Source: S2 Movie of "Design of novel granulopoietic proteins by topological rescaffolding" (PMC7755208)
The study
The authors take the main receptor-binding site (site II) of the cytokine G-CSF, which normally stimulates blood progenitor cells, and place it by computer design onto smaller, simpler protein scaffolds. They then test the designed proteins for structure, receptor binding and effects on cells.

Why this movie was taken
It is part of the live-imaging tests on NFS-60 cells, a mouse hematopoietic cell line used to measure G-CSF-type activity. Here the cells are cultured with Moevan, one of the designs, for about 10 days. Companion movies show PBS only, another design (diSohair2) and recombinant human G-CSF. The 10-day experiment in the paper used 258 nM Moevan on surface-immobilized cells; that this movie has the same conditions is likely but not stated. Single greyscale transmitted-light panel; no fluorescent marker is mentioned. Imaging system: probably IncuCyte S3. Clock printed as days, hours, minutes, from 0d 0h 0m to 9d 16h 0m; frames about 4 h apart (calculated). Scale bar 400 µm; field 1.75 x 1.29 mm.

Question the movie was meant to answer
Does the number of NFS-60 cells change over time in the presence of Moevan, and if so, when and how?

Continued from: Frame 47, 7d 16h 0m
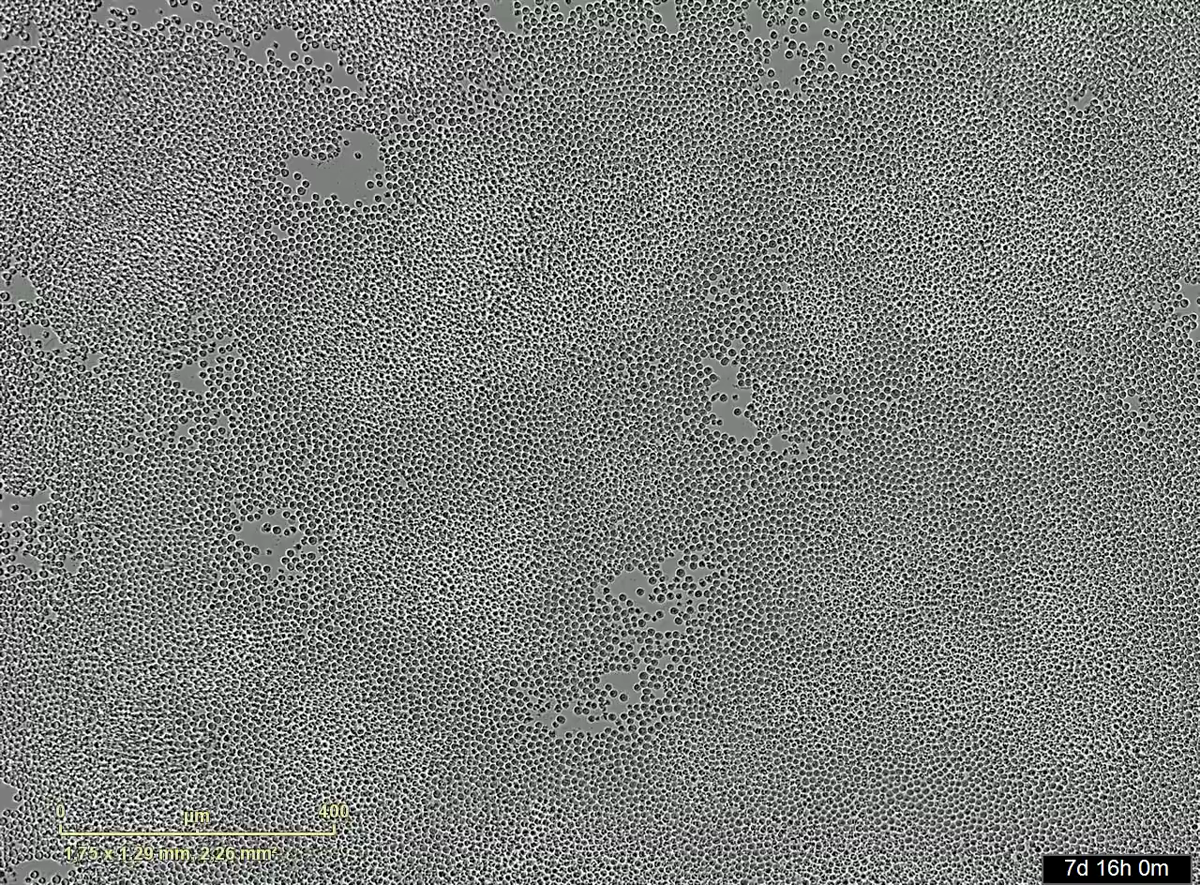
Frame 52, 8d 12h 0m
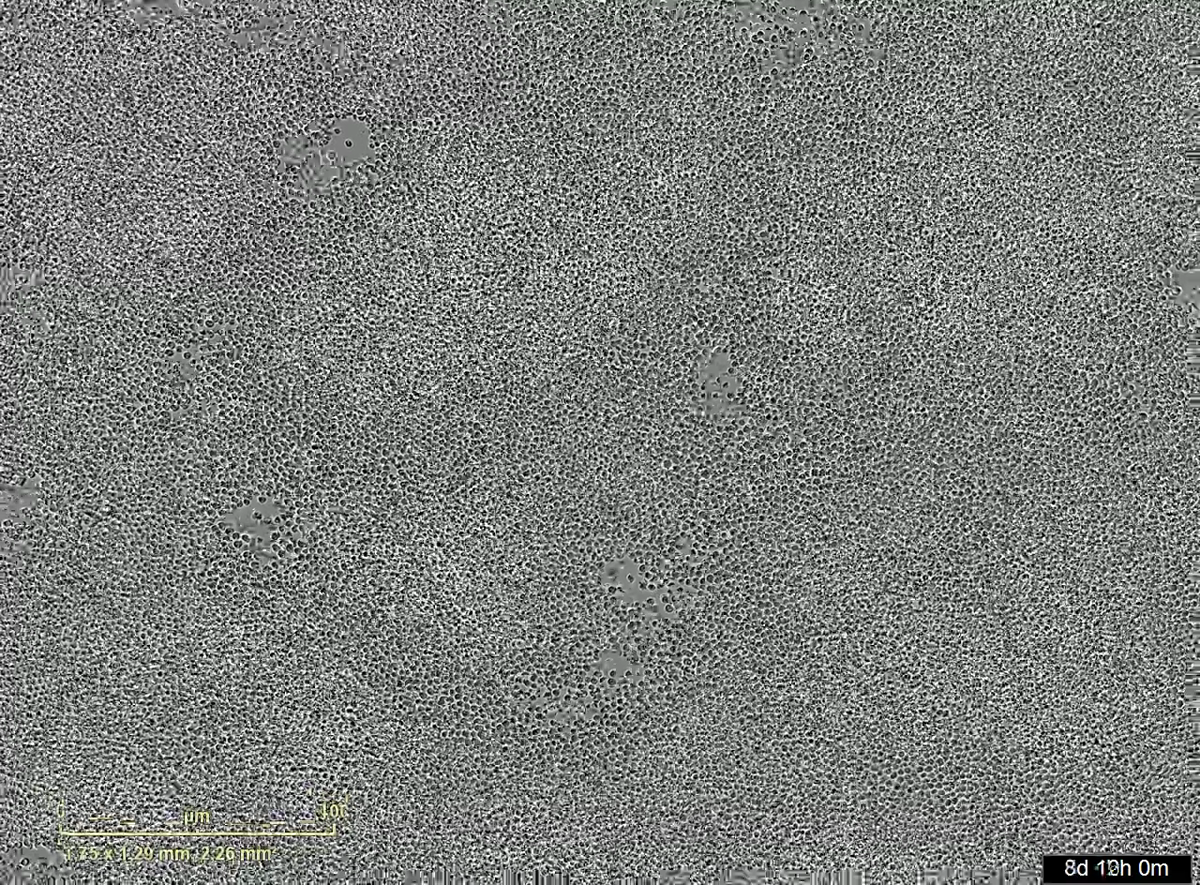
The NFS-60 population keeps filling the last open surface over these 20 hours. The upper-left clearing loses roughly half its area, the central channel and the gaps below the central sheet narrow, and several left-hand openings nearly close, so open space falls from just under 1% of the field to about a quarter of that. This proceeds gradually and is already visible by 8d 0h, before smearing becomes heavy, so it exceeds the earlier four-hour reshuffling.

The cell pattern also looks progressively finer and less regular, but smearing grows in step with it, so tighter packing or stacking cannot be read here. Continued doubling every 45 hours would add about a third more cells, far more than so little open surface could hold, so either crowding out of plane absorbs the gain or division has slowed. Yet some clearings persist, suggesting that weakly attached cells transmit little sideways pressure.

Broad detachment is absent and resolvable edge cells remain round. Moevan-supported survival remains plausible, but scattered death and slowing division would be hidden.

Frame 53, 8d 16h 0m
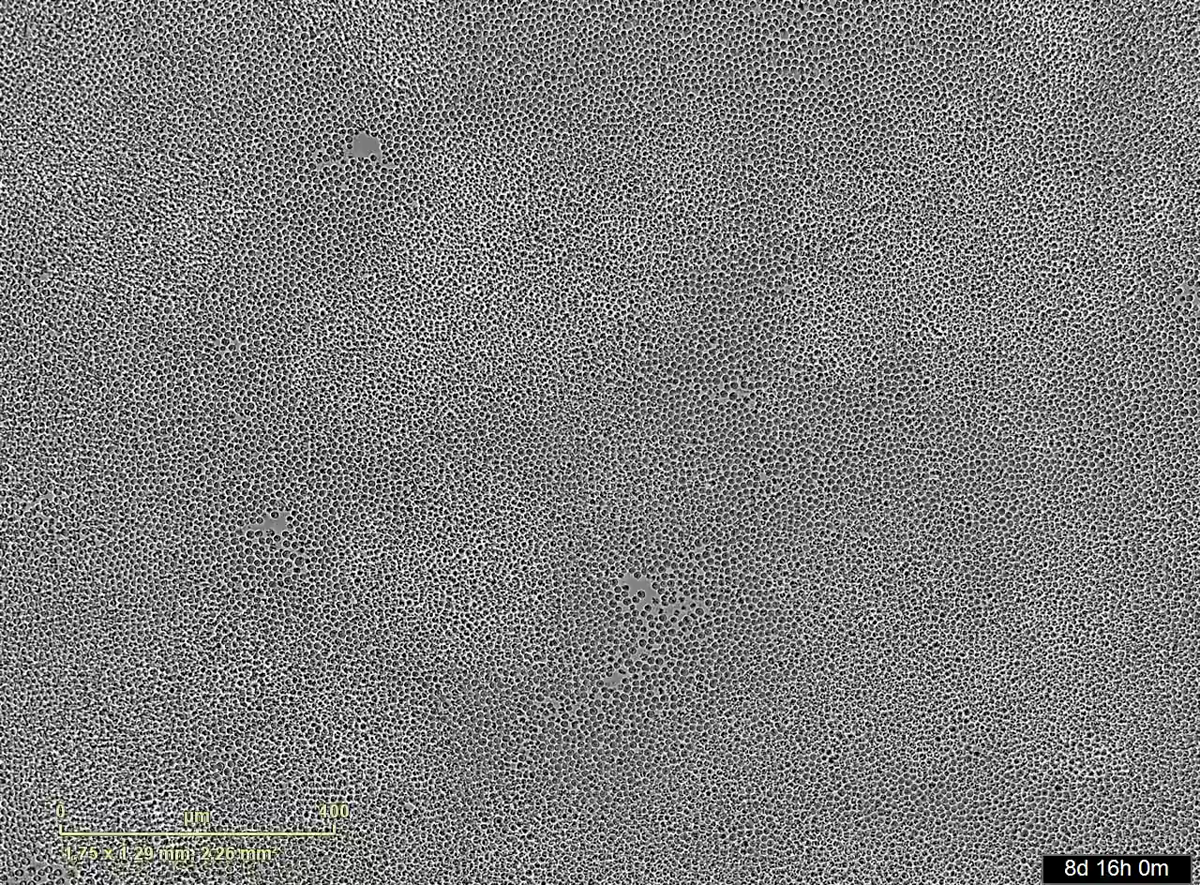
The NFS-60 layer is now almost closed, with cells occupying nearly all of the last open surface. The upper-left clearing has shrunk to a pocket a few cells wide, the central channel is nearly filled, and the gaps below the central sheet are reduced to small spaces. Smearing at 8d 12h may have preserved outdated clearings, so some of this closure probably occurred before these four hours, and the apparent speed is not a division rate.

Around the former clearings, cells form a regular honeycomb of round, smooth-edged bodies. In the upper-left sheet, cells are finer-textured and poorly separable, probably squeezed, tilted or stacked by accumulating daughters, although focus may contribute. Compared with the last sharp view a day earlier, visible cell number has risen by no more than a few percent, against the roughly 45% expected at the day-5 pace, so growth in the visible plane has nearly stopped.

Few shrunken cells or fragments are visible where individuals can be resolved. Survival support, plausibly through Moevan-engaged receptor, therefore appears sustained, but covered area has nearly saturated and can no longer track further growth.

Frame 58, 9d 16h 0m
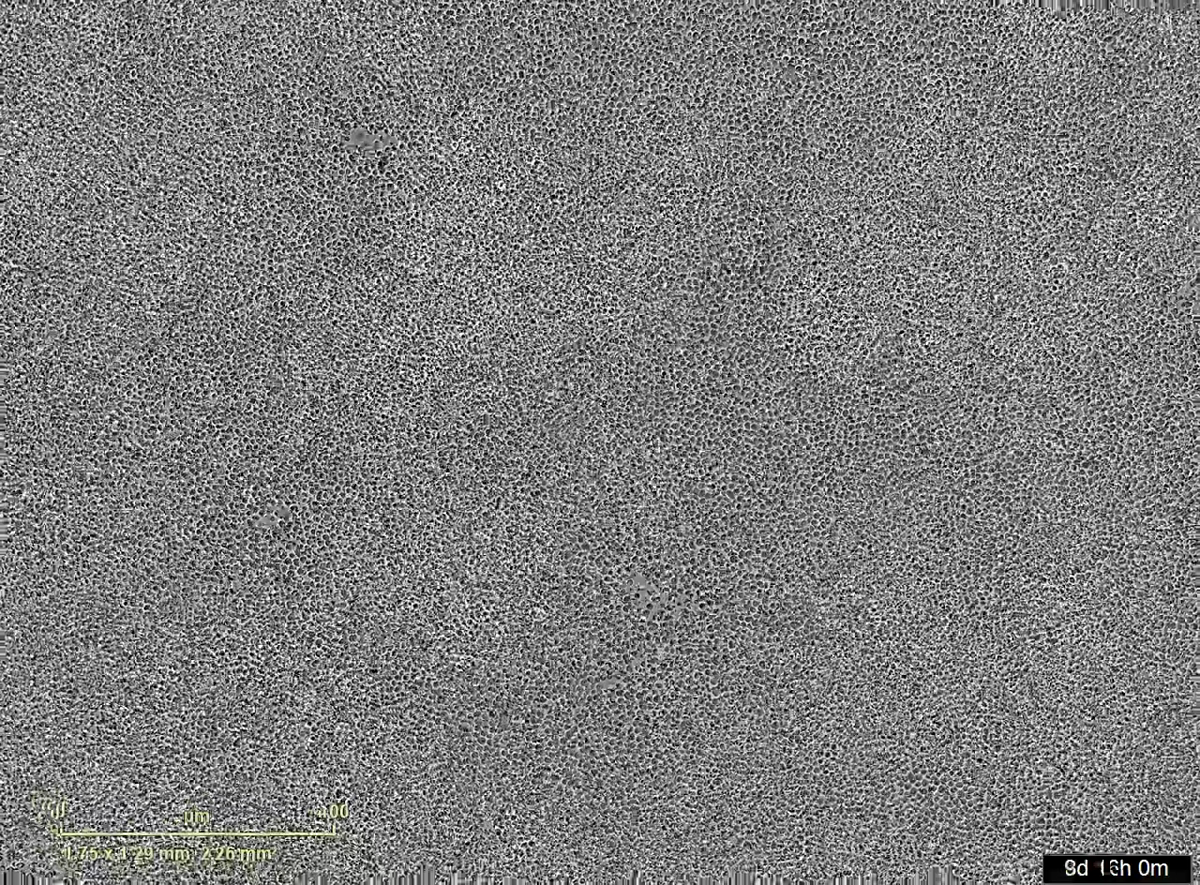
The NFS-60 population remains an effectively closed layer, with no sign of collapse after more than nine days. The last pockets of open surface shrink or break up where they stood, though their faint remnants may be outdated image left by compression. The cell pattern looks finer and less orderly, but smearing grows over the same period and can mimic this, so neither further packing nor onset of death can be read here. Doubling every 45 hours would add about 40% more cells in this interval, which covered area can no longer show.

Across the movie, cell number is flat for about 16 hours, rises slowly to day 2.5, grows fastest around days 4–5.5 with a doubling time of about 45 hours, and then becomes hard to read as space fills. Growth from about 2,500 to well over 10,000 cells fits sustained receptor signalling through Moevan's site II. The untreated companion culture supports this, since its cells shrink within hours and never expand. The G-CSF culture grows faster, doubling in about a day.

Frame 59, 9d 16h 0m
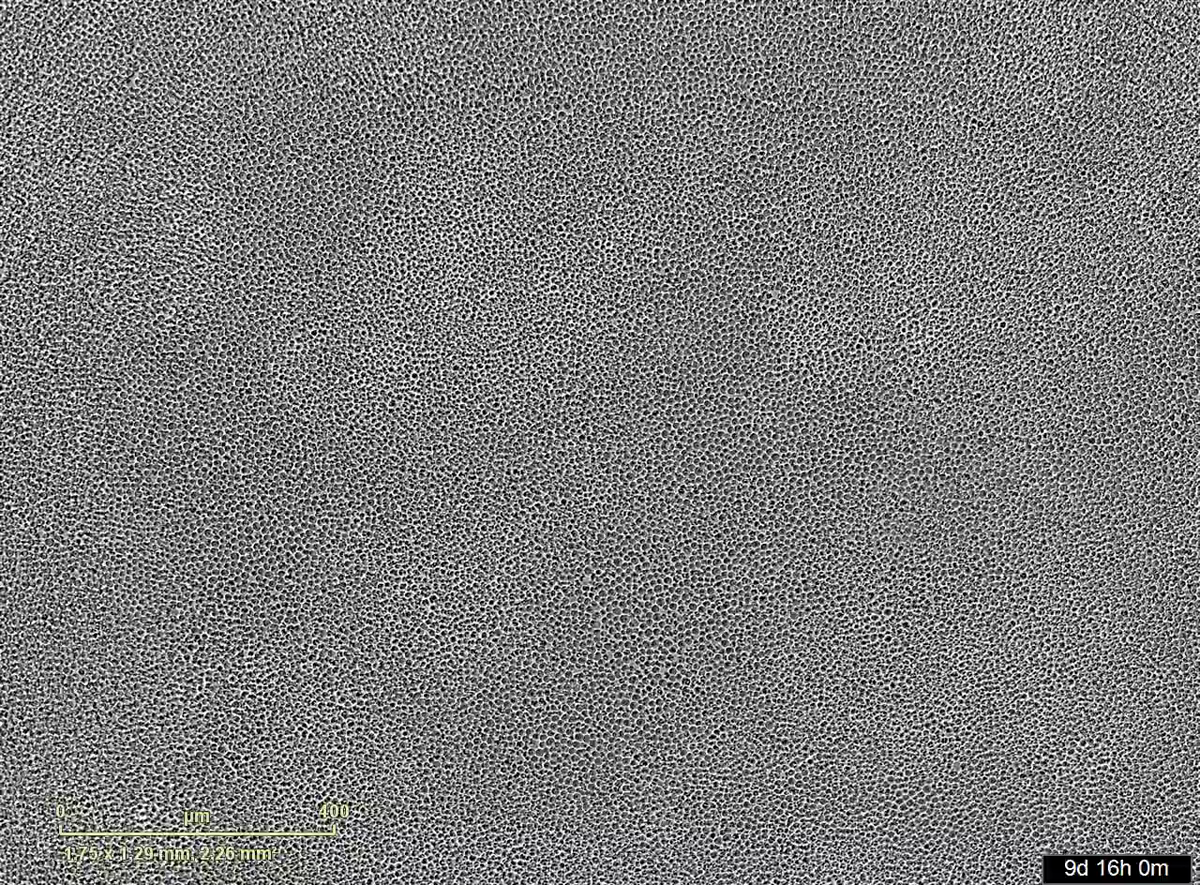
Little time can have passed since the previous view, at most one imaging step, so no new growth is shown, but with smearing much reduced the final state of the NFS-60 population can be read: a closed layer of mostly intact-looking cells. Cells occupy the sites of the last pockets. Round, closely packed cells in a largely honeycomb-like sheet span most of the field. Regions at the left and right are finer, streakier and harder to separate, probably through squeezing or stacking, or focus and remaining compression.

The field holds some 17,000–23,000 cells in one plane, about seven to nine times the start, or roughly three net doublings. Cell spacing and visible number are no greater than at 8d 16h, so growth in the plane has stopped over the last day. Unbroken 45-hour doubling from day 5.5 would have given about three times more cells, so division slowed, loss rose, or many cells lie out of plane. No wave of shrunken bodies is visible, which fits lasting survival support through Moevan-engaged receptor. The untreated companion culture, already shrunken within about 8 hours, shows that this survival and growth depend on treatment.

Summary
NFS-60 cells are myeloid progenitor-like cells that need cytokine signalling to divide and avoid apoptosis. Moevan presents G-CSF's receptor-binding site II on a simpler scaffold. If it activates the receptor productively, the known JAK-STAT, MAPK and Akt pathways (PMC9135769) should sustain growth. The movie shows only the balance of division and death.

At 0d, roughly 2,500 mostly round cells are scattered with ample free surface. Cell number is flat for about 16 hours and up by only around 10% at 1d 8h, while cells gather into groups and some shrunken bodies appear. Net growth is clear by 2d 16h and accelerates: the doubling time falls from about 60 hours to about 50 by day 4 and about 45 around days 4–5.5. By 5d 12h patches have merged into broad sheets with crowded cores. Open space falls to about 5% of the field at 6d 16h, below 1% at 7d 16h and almost none at 8d 16h. At 9d 16h a closed, largely honeycomb-like layer remains, some 17,000–23,000 cells in one plane, without visible collapse.

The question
Yes: cell number rises in the presence of Moevan, about seven- to nine-fold, or roughly three net doublings. Comparing 0d, 5d 12h and 9d 16h shows this clearly. Growth follows a lag of about a day, is fastest around days 4–5.5, and continues by filling gaps until about day 8.5. The visible number rises by only about a quarter from 5d 20h to 7d 4h and little after 7d 16h, so growth in the plane slows to a stop. The gain builds at existing patches days after plating, so division explains it better than settling or clustering.

The companion movies place this effect. With PBS, most cells are shrunken within about 8 hours, over half the bodies disappear and none expand, so survival and growth here depend on treatment. With G-CSF, cells double in about a day and nearly cover the field by day 2; with diSohair2 this takes about four days, with Moevan about seven. Moevan therefore acts, but more slowly, although the cultures start at different densities (PBS and G-CSF nearly twice as dense). That the effect runs through the receptor is not shown here. After about day 6, crowding and compression hide division, slowing and scattered death.

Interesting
1. Growth starts late and stays slower than with G-CSF. Moevan keeps cells alive from the first hours but drives cycling weakly at first. A responsive fraction may outgrow dying neighbours, or a single site II may pair receptor chains inefficiently. Related site-II designs also act more slowly than G-CSF, and their dimeric forms are more active (PMC9135769). The slow start is well supported, its cause is a guess. Single-cell tracking with a death dye, phospho-STAT measurements, and a linked two-copy Moevan could separate these.

2. Patches enlarge where they stand and merge. Daughters may stay together through cell adhesion or surface immobilization, although groups also drift and fuse. I am confident of local enlargement, but clonality is a guess. Mixing two fluorescently labelled populations, on coated and uncoated surfaces, would distinguish clonal growth from aggregation.

3. The crowded layer stops gaining visible cells but does not collapse. Crowded cores appear by day 5, while clearings remain open until about day 8.5, and cell spacing no longer tightens in the last day. Weakly attached progenitors may squeeze or stack rather than push neighbours sideways, or division may slow as medium or Moevan runs down. Persistence and the plateau in the plane are well supported; the choice between stacking, slowing and hidden loss is open. Nuclear-labelled 3D imaging, EdU and death staining, with and without fresh medium or Moevan, would test this.

